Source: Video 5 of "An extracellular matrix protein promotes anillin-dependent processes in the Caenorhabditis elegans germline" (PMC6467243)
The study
The authors deplete the secreted extracellular matrix protein HIM-4 (Hemicentin) and anillin-family proteins in the germline of C. elegans, and test how they relate in the rachis, the shared core of the syncytial gonad, and in dividing germ cells.

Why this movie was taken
It is one of a set of FRAP (fluorescence recovery after photobleaching) films of different rachis proteins. Here it is GFP::ANI-2, an anillin family member, in a live, anaesthetised young adult hermaphrodite; the label shows no RNAi, and a separate film covers him-4(RNAi). Single-plane spinning disk confocal, 488 nm excitation. Methods: two frames are taken, then a chosen region is bleached with a pulsed laser. Left: GFP in white on black; right: apparently the same view with inverted grey levels. The printed clock runs from 0 to 306 s over 103 frames, about 3 s apart (the methods say 20 s). Scale and bleached position are not given; the text says mitotic zone, a figure title says pachytene.

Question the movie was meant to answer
How does GFP::ANI-2 fluorescence in the bleached region behave over time after photobleaching?

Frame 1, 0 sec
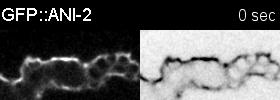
The C. elegans gonad is a syncytium: germ cells sit around a shared cytoplasmic core, the rachis, and each opens into it through a stable intercellular bridge. Other work shows that a corset of actin and non-muscle myosin lines the rachis and rims these openings; its contraction balances the pull of the germ-cell membranes, and when it is weakened the openings widen (PMC6224597). ANI-2, a short anillin lacking the actin- and myosin-binding regions of the canonical protein, is concentrated there and is needed for stable bridges.

In this frame, before any visible bleaching, GFP::ANI-2 is strongly enriched on two facing linings that probably are opposite walls of the rachis cut lengthwise. One wall is nearly continuous and intense; the other is weaker and patchy, perhaps because it lies partly out of the focal plane. At one end the protein outlines several rounded compartments that lie between the two walls, possibly germ-cell openings seen face-on where the focal plane grazes the lining. The faint haze between the walls, above the level outside, could be a soluble pool or out-of-focus lining.

Bleaching will destroy GFP in one patch without removing the protein. Any return of signal must then come from unbleached ANI-2, either exchanging with cytoplasm or moving along the lining; lack of return would indicate a stably held scaffold.

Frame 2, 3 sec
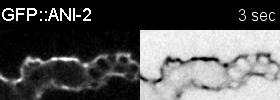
The rachis lining keeps its ANI-2 pattern over these three seconds, and no stretch has lost signal, so this is probably the second of the two pre-bleach frames. The intense stretch of one wall, the bright spot at the junction beside the rounded compartments and the brightest patch on the opposite wall all stay in place at similar strength. Only faint outlines around the compartments differ slightly, which could be noise or a small focus shift in the live worm.

This steadiness gives the baseline for the test, but says nothing yet about turnover: a lining whose ANI-2 molecules constantly bind and leave in balance would look just as constant as one whose molecules stay put. Only bleaching one patch can separate these. The uneven distribution along the wall also means that recovery should be judged against the same patch's own starting level.

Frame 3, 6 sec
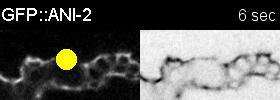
The laser has now destroyed GFP on ANI-2 along the most intense stretch of the rachis lining, starting the test. The disc marking the target hides that stretch in one view, but the inverted view shows its signal reduced to a thin, faint line with no more than about a fifth of the former strength. ANI-2 stays bright on the same wall further along, on the opposite wall and around the rounded compartments, so the loss is local rather than a focus change.

The faint line still follows the wall's earlier contour, with no gap or snap outward. In other work, cutting this lining makes it recoil at about a micrometre per second (PMC6224597), so the pulse probably bleached the fluorophore without cutting the tense cortex. The ANI-2 molecules themselves are presumably still there, now dark.

The haze in the core just beneath the target also drops, while the haze further along does not. Some of it is therefore probably out-of-focus lining caught by the same pulse, rather than freely mixing protein.

The residual line could be GFP that escaped bleaching, or molecules that arrived before this image was taken. Dimming reaches past each edge of the disc by about a quarter of its width, so this faint level is the starting point for judging recovery.

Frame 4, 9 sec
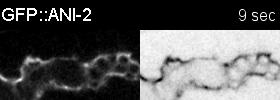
The bleached stretch of rachis lining has regained no clear signal in its first three seconds, so the ANI-2 there is not being replaced within a few seconds. With the target mark gone, both views show the same thin, faint and slightly patchy line, about as weak as in the previous inverted view. ANI-2 remains bright on the same wall to either side and on the opposite wall.

Small soluble proteins typically diffuse over micrometres within seconds, so fluorescent ANI-2 in the core could probably have reached this patch already. If so, the lack of refilling suggests that the limit is slow release of dark molecules from their binding sites, or a small free pool. The bright flanks have not visibly advanced inward either, giving no sign of rapid sliding along the cortex.

The lining stays continuous and holds its contour, further supporting bleaching without a cut. Three seconds cannot distinguish slow turnover from a stable scaffold.

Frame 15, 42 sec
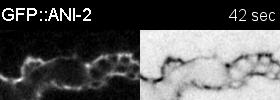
The rachis lining still holds its bleached ANI-2 in place: 36 seconds after the pulse, the target stretch is the same thin, faint line, if anything slightly weaker than just after the bleach. In other FRAP work on this lining, the actin bundler plastin regained half of its mobile, and larger, pool in about 37 seconds, while myosin and especially ANI-2 were slower (PMC6224597). ANI-2 here is thus probably held more firmly than the actin network's fast components, perhaps in a scaffold anchored to the membrane. A very small free pool could also slow recovery.

The bright flanks keep their edges, and the junction spot beside the compartments has not spread into the dim stretch, which argues against fast diffusion or flow along the lining. Unbleached ANI-2 stays strong elsewhere, so imaging itself is not obviously hiding recovery. The middle of the bleached wall has bowed outward by less than a tenth of the target's width over about half a minute. That is far too slow for the recoil of a cut, and probably reflects slight tissue movement or focus drift. Recovery over minutes remains possible.

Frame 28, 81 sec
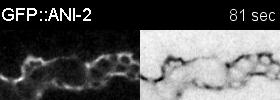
The rachis lining still has not replaced its bleached ANI-2 about 75 seconds after the pulse. The target stretch remains a faint line, weakest next to the junction spot, and its small variations come and go without building up. Exchange over tens of seconds now looks unlikely for most of this ANI-2, strengthening the case for a firmly held pool, although a scarcity of free fluorescent protein could still contribute.

The flanks remain the nearest source of bright ANI-2, yet neither feeds a visible gradient into the dim stretch, so sideways movement along the lining must also be slow.

Among the rounded compartments, one outline becomes a clearer ring, and the junction spot lies slightly further from the dim stretch than before. The lining there is probably shifting slightly with the tissue or through the focal plane. The junction spot and the brightest patch on the opposite wall both keep the strength they had just after the pulse, so imaging is bleaching little GFP and is not hiding a recovery.

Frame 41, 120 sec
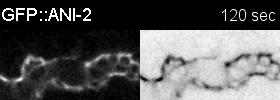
The rachis lining still holds its bleached ANI-2 without visible replacement nearly two minutes after the pulse. The target stretch remains a thin, slightly beaded line, weakest beside the junction spot, and its flicker shows no rise beyond the level just after the pulse. This extends the evidence for slow exchange to the scale of minutes, although one region cannot show whether a small fraction is mobile.

The junction spot stays compact and strong right next to the dim stretch, again without a spreading gradient, so ANI-2 is probably not diffusing or flowing freely along the cortex. Its steady strength again shows that bleaching from imaging is slight and unlikely to mask a recovery.

The germ-cell compartments change outline modestly: the clear ring flattens and becomes less distinct, while a rounder outline appears beneath the opposite flank. Slight tissue movement through the focal plane probably explains both, rather than remodelling of the openings.

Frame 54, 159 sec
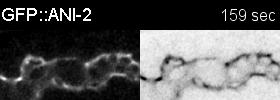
The rachis lining still has not replaced most of its bleached ANI-2 about two and a half minutes after the pulse, but the target stretch has begun to brighten slightly. Since about 120 seconds its line has gained around a twentieth of what the bleach removed, a little more than its earlier flicker. The end beside the junction spot stays almost empty. Fluorescent ANI-2 entering along the cortex from that bright neighbour should have filled this end first, so lateral supply from there remains negligible.

The gain could be a small, slowly exchanging fraction of ANI-2. It coincides, however, with a change in how the tissue is cut: the bleached wall has moved from its slight outward bow back to its original position, the margin of the dim stretch nearest the other flank brightens, and the compartment outlines soften. A tilt or shift through the focal plane could therefore produce the same faint rise. The opposite wall's brightest patch keeps its strength, so imaging is not masking a larger recovery, and most of the ANI-2 behaves as a long-lived part of the lining.

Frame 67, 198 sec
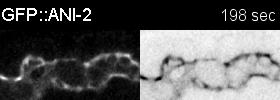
The rachis lining still keeps most of its bleached ANI-2 more than three minutes after the pulse, so the protein there behaves mainly as a long-lived part of the structure. The faint gain in the target stretch has continued, but it still amounts to less than a tenth of the signal lost. If all the ANI-2 exchanged at one rate, that pace would mean a half-time of at least some 25 minutes; a small mobile fraction in a mostly fixed pool would fit too. The end beside the junction spot remains nearly empty, although bright ANI-2 still sits right next to it.

The wall is also sagging toward the core while it brightens, so the gain cannot be cleanly separated from a change in how the focal plane cuts the lining. Above the rounded compartments, which were not bleached, a weak gap in the lining narrows from one side over tens of seconds. This shows that signal along the lining can also change through slight tissue movement, without any bleached ANI-2 being replaced.

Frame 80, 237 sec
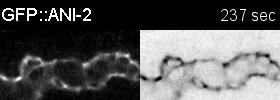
The rachis lining still has not replaced most of its bleached ANI-2 nearly four minutes after the pulse. The target stretch has regained roughly a tenth of what it lost and its rise has now slowed, while its neighbours remain far brighter. Unbleached ANI-2 in the junction spot and further along the lining keeps its strength, so bleaching from imaging is not masking substantial replacement.

The dim stretch is also getting slightly shorter, because the junction spot has moved inward by about a tenth of the target's width. It moves as a compact unit with the unbleached lining behind it, as slight tissue displacement would produce, whereas ANI-2 diffusing along the cortex should smear into a gradient. At the other margin, the lining that had been partly dimmed brightens to a small node without pushing further in.

Above the rounded compartments, the unbleached lining keeps a weak gap between two brighter stretches, which fits stable local differences in ANI-2 density or binding sites. The rachis keeps its overall shape, so the lack of substantial recovery is not accompanied by visible collapse or rupture.

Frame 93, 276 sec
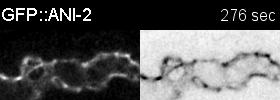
The rachis lining still keeps most of its bleached ANI-2 dark about four and a half minutes after the pulse. The target stretch remains a thin, faint line, little changed over the last minute. At its end away from the junction spot, the partly bleached margin has become a bright node, but the node's edge has not moved into the dim line.

The clearest change lies beside that node. In the unbleached lining ANI-2 outlines a loop next to a rounded space; the strand between loop and space becomes stronger and more continuous, while the loop's outer arc weakens. A diffuse ANI-2 band between the rounded space and the core beneath the bleached stretch also strengthens. ANI-2 gathering at the node and strand could produce this pattern, and tension along the lining might drive it, but it would require mobility not seen along the bleached line. More probably the folded lining is tilting, so that the focal plane now cuts the rims between neighbouring openings; the compartment outlines near the junction spot soften at the same time. Most ANI-2 therefore still behaves as a long-lived part of the lining.

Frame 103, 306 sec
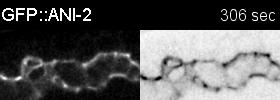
The rachis lining ends the film with most of its bleached ANI-2 unreplaced, five minutes after the pulse. The target stretch has regained about a tenth of the lost signal, and its rise has nearly levelled off; the junction spot has closed in slightly on its far end. If all the ANI-2 exchanged at one rate, a tenth in five minutes would mean a half-time of about half an hour. Earlier work on the rachis instead found about 29% of ANI-2 mobile, with a half-time near two minutes (PMC6224597). The small gain here could be such a minor mobile pool, but the wall also sags and tilts as it brightens.

The unbleached loop beside the node keeps its strong strand and weak outer arc, with only flicker in the last seconds, and the band of ANI-2 next to the rounded space remains clear. This supports a lasting tilt of the lining rather than ANI-2 moving rapidly back and forth.

Most ANI-2 therefore probably belongs to a long-lived scaffold, which would suit intercellular bridges that must stay open. Scarce free protein, or laser damage that blocks new binding, could also limit recovery. One bleached region cannot exclude these, nor show whether HIM-4 holds ANI-2 in place.

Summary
The worm's germ cells share a cytoplasmic core, the rachis, through stable openings. Other work places ANI-2 on the contractile lining of this core and shows that it keeps the bridges stable. Here GFP::ANI-2 marks two facing linings, probably opposite rachis walls, and outlines of rounded compartments, possibly germ-cell openings seen face-on. At 0–3 s the pattern is steady. By 6 s the laser has darkened the strongest stretch of one wall to a fifth or less. The wall neither gaps nor recoils, so the cortex was probably bleached without being cut. The stretch stays flat for about two minutes, then gains slowly, reaching about a tenth of the lost signal by 306 s. Meanwhile the wall bows slightly outward and then sags inward, the dim stretch's margin away from the junction spot brightens to a node, the compartment outlines soften and a loop in the unbleached lining becomes clearer. These changes probably reflect tissue tilt or focus drift, which may also explain part of the gain. Most ANI-2 in this stretch behaves as a long-lived part of the lining.

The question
GFP::ANI-2 fluorescence falls sharply at the bleach and recovers very little over the next five minutes. The frames at 0 and 9 s show the loss; that at 120 s shows no recovery yet; those at 198 and 306 s show a slow rise to roughly a tenth of what was lost. The true fraction may be smaller, because the brightest pre-bleach signal is clipped and the tissue moves. Unbleached lining and the junction spot keep their strength after the pulse, so bleaching from imaging does not hide a larger recovery. In the study's companion films, single regions of ANI-1 and myosin NMY-2 regained about half and a third in the same time, so the setup can reveal faster turnover. Earlier rachis FRAP also found ANI-2 mostly immobile, with about 29% mobile (PMC6224597). One region gives no reliable mobile fraction or half-time. This film cannot test whether HIM-4 holds ANI-2 in place; the companion him-4(RNAi) film shows a similarly small recovery, but it too is one region.

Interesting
1. ANI-2 does not spread along the bleached line, yet the partly bleached margin away from the junction spot brightens to a node from about 140 s, reaching nearly twice its early level. ANI-2 could be gathering there as the lining contracts, or the focal plane could be reaching a rim between openings; the neighbouring changes favour the second. Confidence is moderate that spread is slow, low for the node's cause. Photoconverting a small patch of tagged ANI-2 and following it in Z-stacks, with a membrane marker, would test this.

2. The opposite wall becomes more uneven late in the film (237 and 306 s, against 42 s), though its brightest patch strengthens only slightly. ANI-2 might be clustering as cortical tension changes, but focus drift could produce the same look. Confidence is low. Z-stacks with a membrane marker would separate these.

3. The loop and rounded space become distinct by 306 s, with a band of ANI-2 beside the space, while compartment outlines at the other end fade. Bridges or folds could be remodelling, though tilting tissue is likelier. Confidence is low. Volume imaging of ANI-2 and membrane without bleaching would show whether openings really change.

